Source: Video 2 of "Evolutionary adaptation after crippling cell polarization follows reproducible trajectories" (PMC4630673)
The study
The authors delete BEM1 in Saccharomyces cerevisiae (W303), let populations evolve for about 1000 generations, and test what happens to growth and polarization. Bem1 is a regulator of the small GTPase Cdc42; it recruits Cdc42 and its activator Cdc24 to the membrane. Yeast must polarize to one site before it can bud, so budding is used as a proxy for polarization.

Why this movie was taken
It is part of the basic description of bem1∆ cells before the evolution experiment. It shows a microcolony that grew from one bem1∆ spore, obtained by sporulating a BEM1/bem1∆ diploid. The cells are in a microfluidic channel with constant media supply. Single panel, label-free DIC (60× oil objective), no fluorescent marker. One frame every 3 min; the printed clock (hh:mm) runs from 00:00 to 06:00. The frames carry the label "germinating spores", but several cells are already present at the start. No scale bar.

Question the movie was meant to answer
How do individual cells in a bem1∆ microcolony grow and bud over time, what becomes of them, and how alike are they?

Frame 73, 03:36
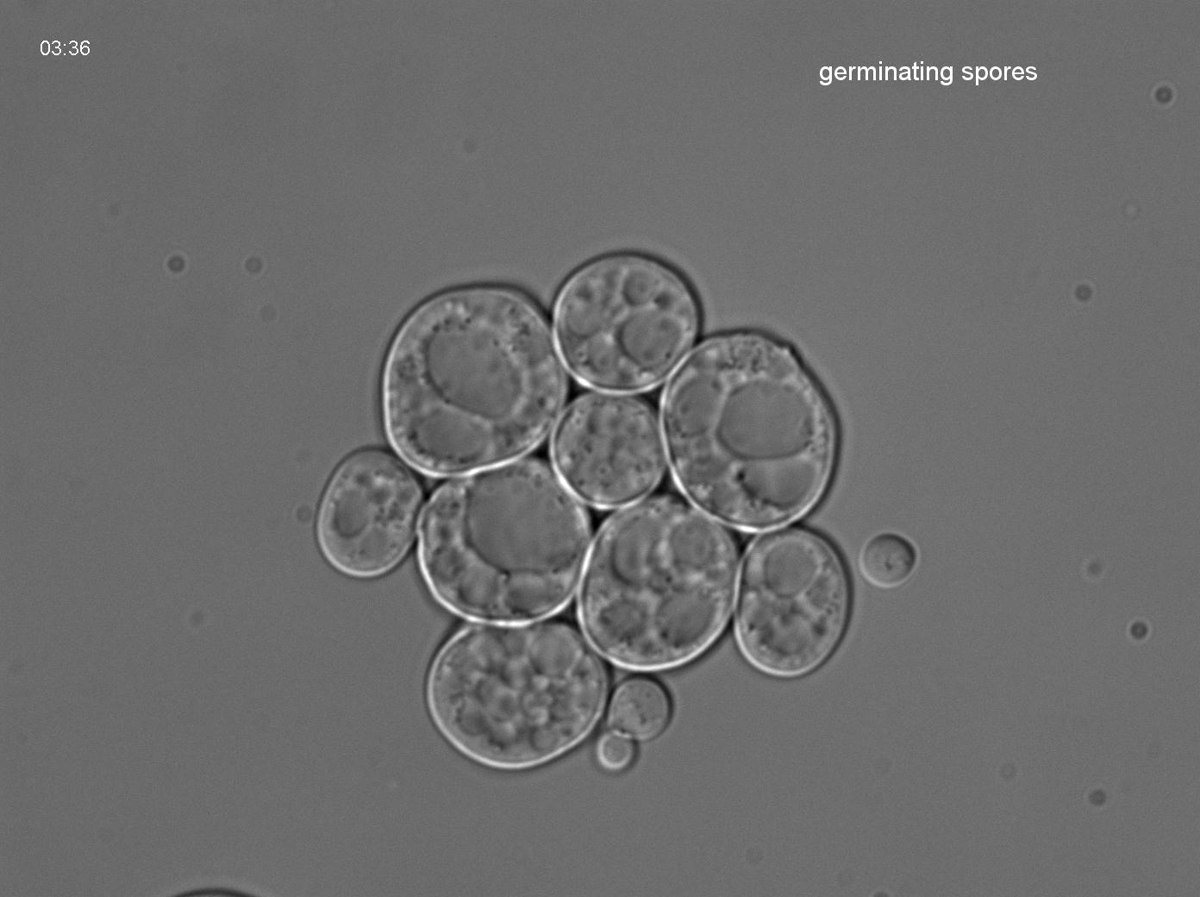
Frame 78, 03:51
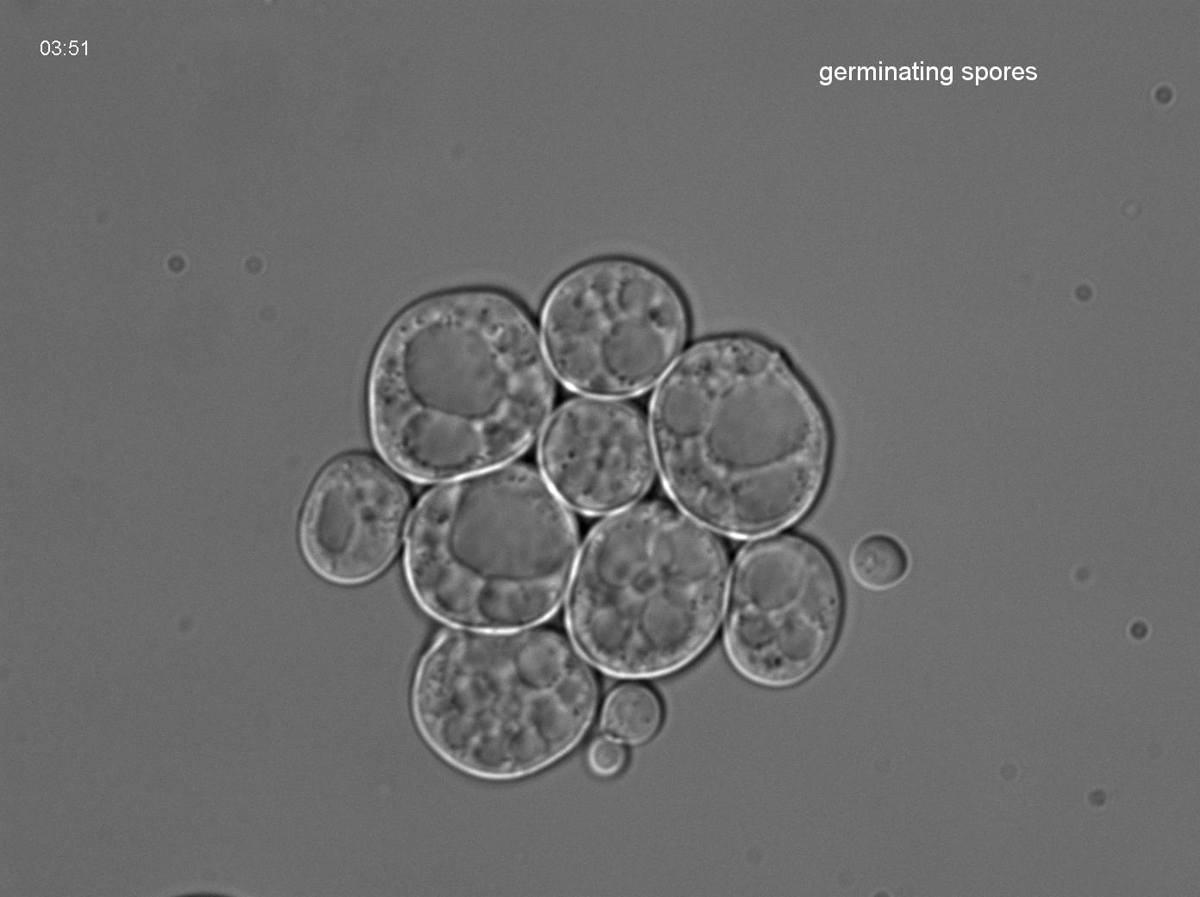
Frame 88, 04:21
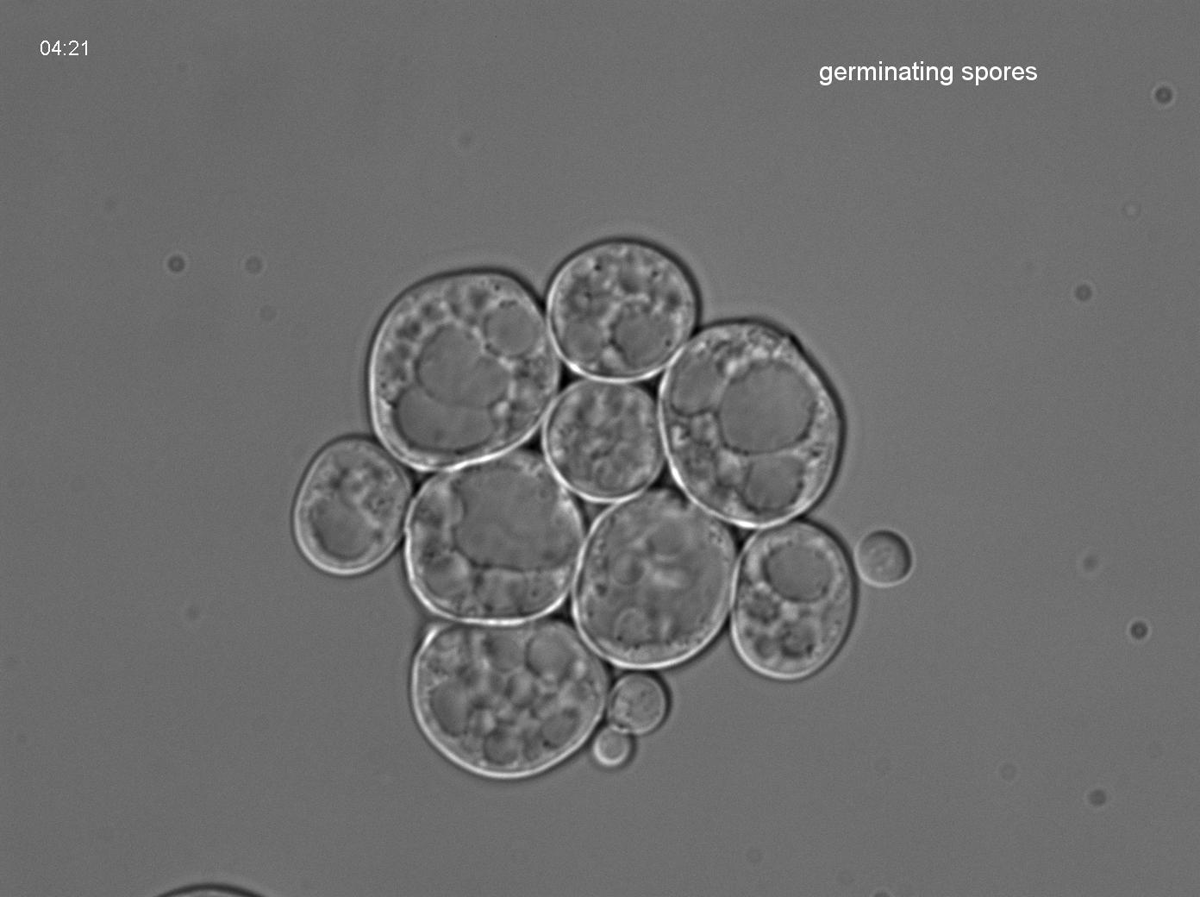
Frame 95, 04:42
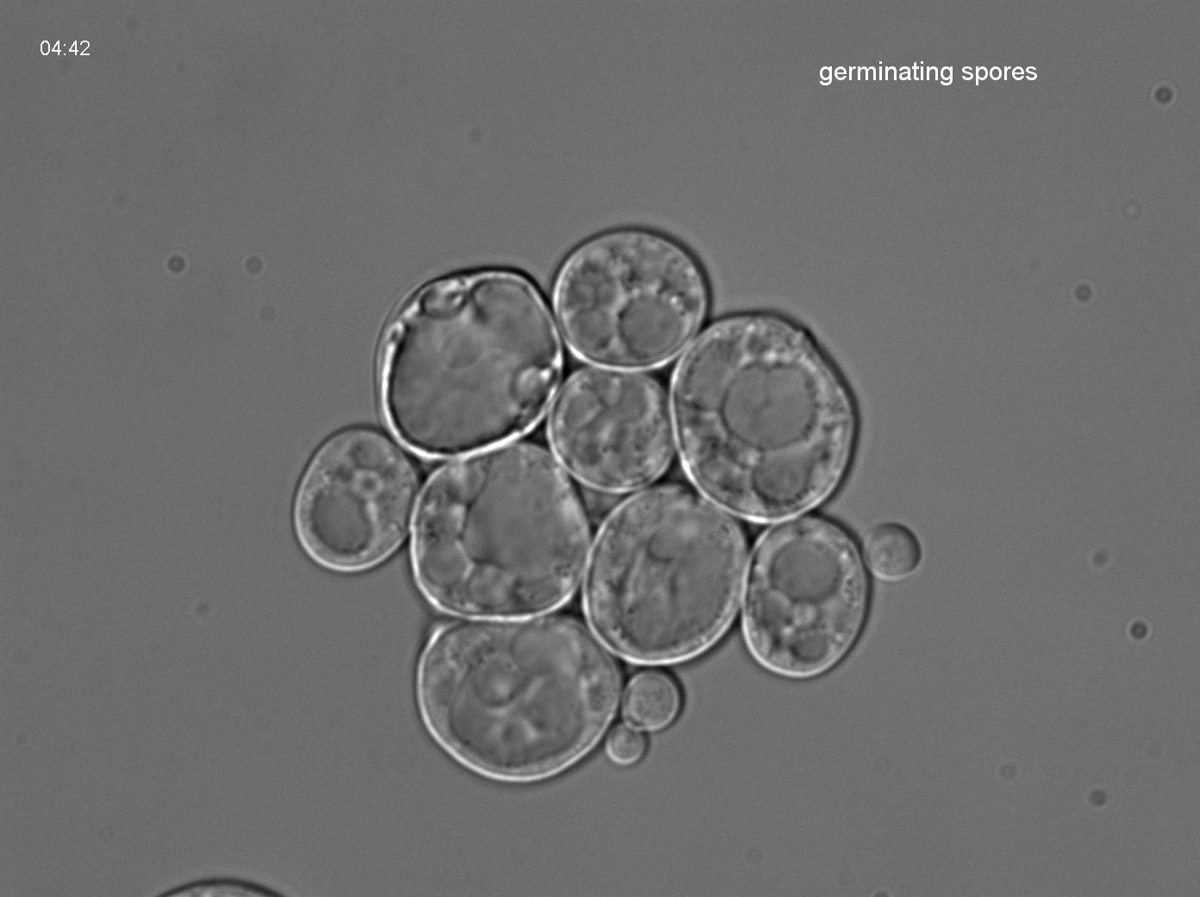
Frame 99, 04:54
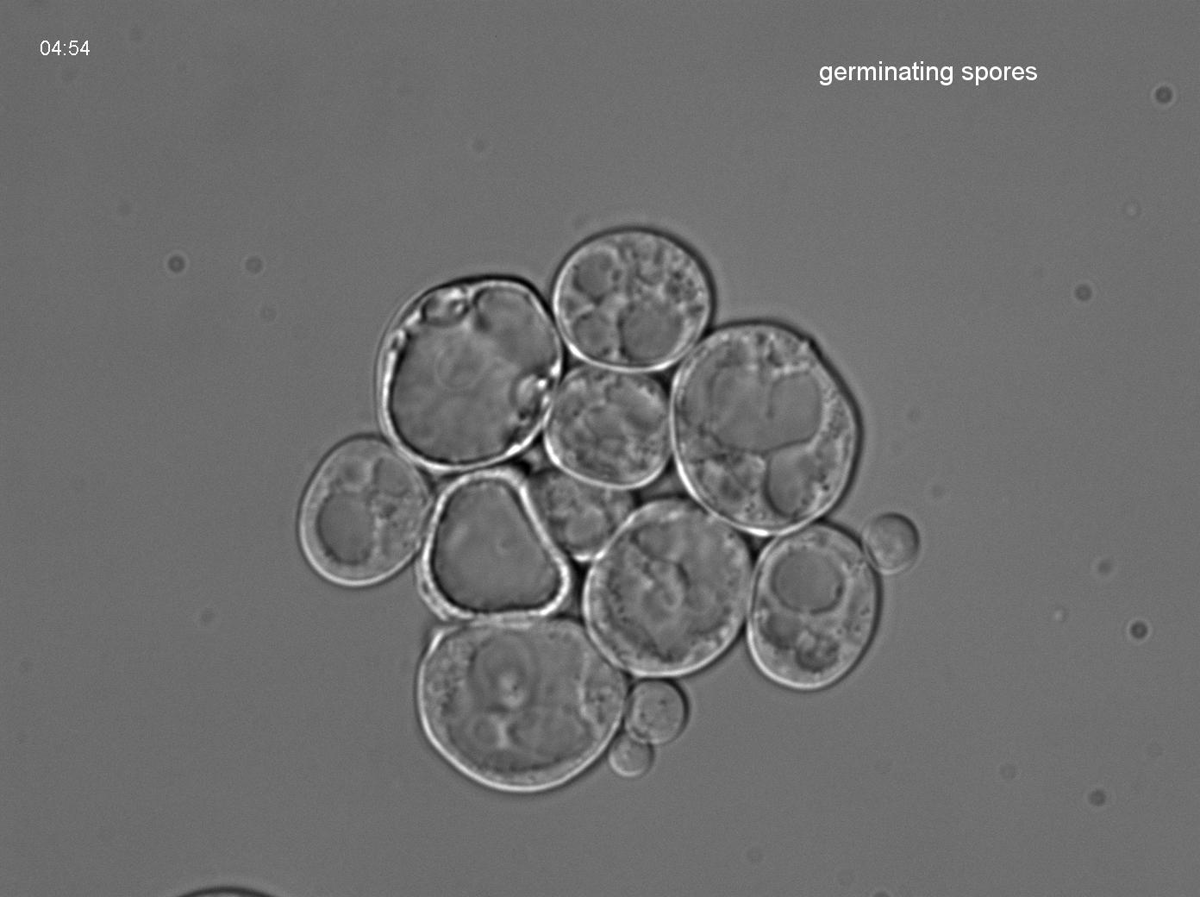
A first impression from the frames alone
Vacuole fission occurs almost together across the colony, then staggered fusion, and all three deaths fall in the fusion phase. Seen: between about 03:03 and 03:36 vacuoles divide in several cells at once. The lowest, middle and central cells fill with small compartments, and the main vacuoles of the upper-left and rightmost cells gain partitions. From 04:06 the reverse spreads cell by cell: middle (04:06-04:15), lowest (04:36-04:42), rightmost (about 04:57), central (by 05:12), then partly oval body and flank bud (about 05:51). All three losses (04:36, 04:51, 05:30) fall in this second phase. Known: hyperosmotic stress promotes vacuole fission; hypo-osmotic conditions or starvation favour large fused vacuoles. Inference: a near-simultaneous fission phase in unsynchronised cells suggests a shared external change (medium osmolarity, nutrient flow, accumulated light), with fusion timing then set within each cell. If so, some deaths may reflect an environmental step acting on weakened large cells, not loss of Bem1 alone. The order of fusion could also be chance, and the top cell takes little part.

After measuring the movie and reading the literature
Loose cluster of vacuole splitting in bem1∆ yeast
In one colony, six of eight measured giant yeast cells shifted towards split vacuoles around the same part of the movie, but starts were spread over about 36 minutes, a focus jump fell in the middle, the colony did not shrink, and only one of three dying cells was clearly merging vacuoles just before death, so a shared shock is not shown.

Tests that would settle this could not be run: blind scoring, a vacuole marker or z-stack, resolvable wild-type vacuoles in the same field, a medium log. The calls were spent. What follows concerns eight cells of one colony.

Yeast vacuoles trade between few large and many small compartments. The first reader proposed that a shared environmental change made them split together, then fuse, with deaths in the fusion phase.

The splitting is real. Lowest and middle cells fill with small compartments; the large vacuoles of the upper-left and rightmost cells become partitioned. In the measure, 6 of 8 cells shift towards fission. Central and lower-left do not, although by eye the central cell and a minor lobe of the lower-left also divide. Starts run from frames 56-61 (middle) to about 70 (top), so 'almost together' is too strong.

Is the cluster more than chance? Most tests say it is unresolved (p 0.06-0.23). Three go the other way: p=0.03, 0.035 and 0.009. The last is carried by drops at frames 67-69, where the movie defocuses and a loose cell jumps to the colony. Skipping those frames leaves p=0.09-0.12. Partitions persist afterwards, so focus did not create them, and a disturbance at 67 came too late for the first cells. With eight cells, a shared influence is neither shown nor excluded.

An acute hyperosmotic step fits poorly. Colony area shows no net shrinkage outside the defocused frames, and salt-induced fragmentation takes 3-8 minutes in all cells. Against my reading, background intensity change correlates with vacuole smoothness (r=0.57), but an earlier fall brought no fission. For it, the lowest cell had already gone through smaller cycles, and two Video 1 bem1∆ cells look out of step (viewed only).

Fusion is confirmed in 3 of 5 named cells and partial in 2. All 3 death times are right and all come late, but only 1 of 3 cells, the lower-left, was clearly merging just before. The upper-left still had two lobes one frame before death, though its measured smoothness rose at frame 80; the rightmost had rearranged earlier and was still compartmented when it burst. Size and time rise together, so the link is untested.

The paper reports isotropic growth and lysis in 16 of 35 cells, citing this movie; the passages and figure I opened do not discuss vacuoles.

Best reading: known, cell-by-cell vacuole turnover in oversized cells, loosely clustered. The cause is untested.

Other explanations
1) Slow shared influence (room, lamp, temperature, medium): about 15%. For: 6 of 8 cells; background falls from frame 64 to 79 (about 2 h cycle, also in Video 1); r=0.57. Against: the fall at 25-35 brought slightly more smoothness (+0.19 against -1.12); few cycles; background is not a measure of temperature.
2) Handling, flow or stage disturbance at 03:18: about 10% as trigger for the UL and rightmost partitions. For: defocus and loose-cell jump in the same frame; UL splits between 66 and 68. Against: middle, lowest, oval and the right-cell lines precede it.
3) Acute hyperosmotic step: about 5%. For: direction. Against: colony area 189,764 px (frame 61), 198,401 (65; a rise above trend), 201,156 (69), 205,672 (73), no net shrinkage apart from defocused 67-68 (small or brief shrinkage, or single-cell shrinkage, would be missed); salt fragmentation takes 3-8 min in all cells regardless of cycle stage.
4) Pure optical-section artefact: about 5%. For: five largest drops at 67-69. Against: partitions persist over 20 frames; several fissions began in focus.
5) Separate question, fusion causing death: about 5%. For: 3 of 3 deaths fall after fusions begin; LL merged just before; UL smoothness rose at frame 80, 13 frames before death; the right cell's vacuole rearranged at 97-101, 10 or more frames before bursting. Against: UL and right were still compartmented. Late deaths also mean larger cells, so timing cannot separate the two.
6) Cell cycle-linked fission: possible within cells, not testable without a marker; part of the best explanation.

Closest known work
Nearest opened: PMC3562189 (passages). Same: vacuoles fragment transiently, in the cell cycle or after hypertonic shock. Differs: that takes 3-8 min in all cells at any cycle stage; here it is slow, 6 of 8 cells, no imposed shock, bem1∆. Left as new: only the loose timing in one colony, which is not established.
PMC9282455 (passages): hypertonic stress and acetate drive fission of isolated vacuoles; states live cells fragment vacuoles in the cell cycle.
PMC10972560 (passages): sphingolipids and hyperosmotic fission; other genotype and stimulus.
PMC10590757 (title and abstract only): cell-cycle-linked vacuolar pH and lipid cycling.
Recalled lead, not found in searches and not read: Bem1 promoting vacuole fusion.

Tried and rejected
Automatic circle tracking fits UL, top, central, LL and middle but lags on lowest, rightmost and oval cells; inner discs with offsets were used, so traces there are approximate, and discs see mainly the cell centre. Per-cell radius by edge fitting was too noisy; only colony area was kept. Area at frame 67 (185,352) is a focus artefact. Automatic tracking of the loose cell failed after frame 62; replaced by viewing. p=0.009 is reported but not relied on: focus confound, several statistics tried. No tool calls remained for further tests.

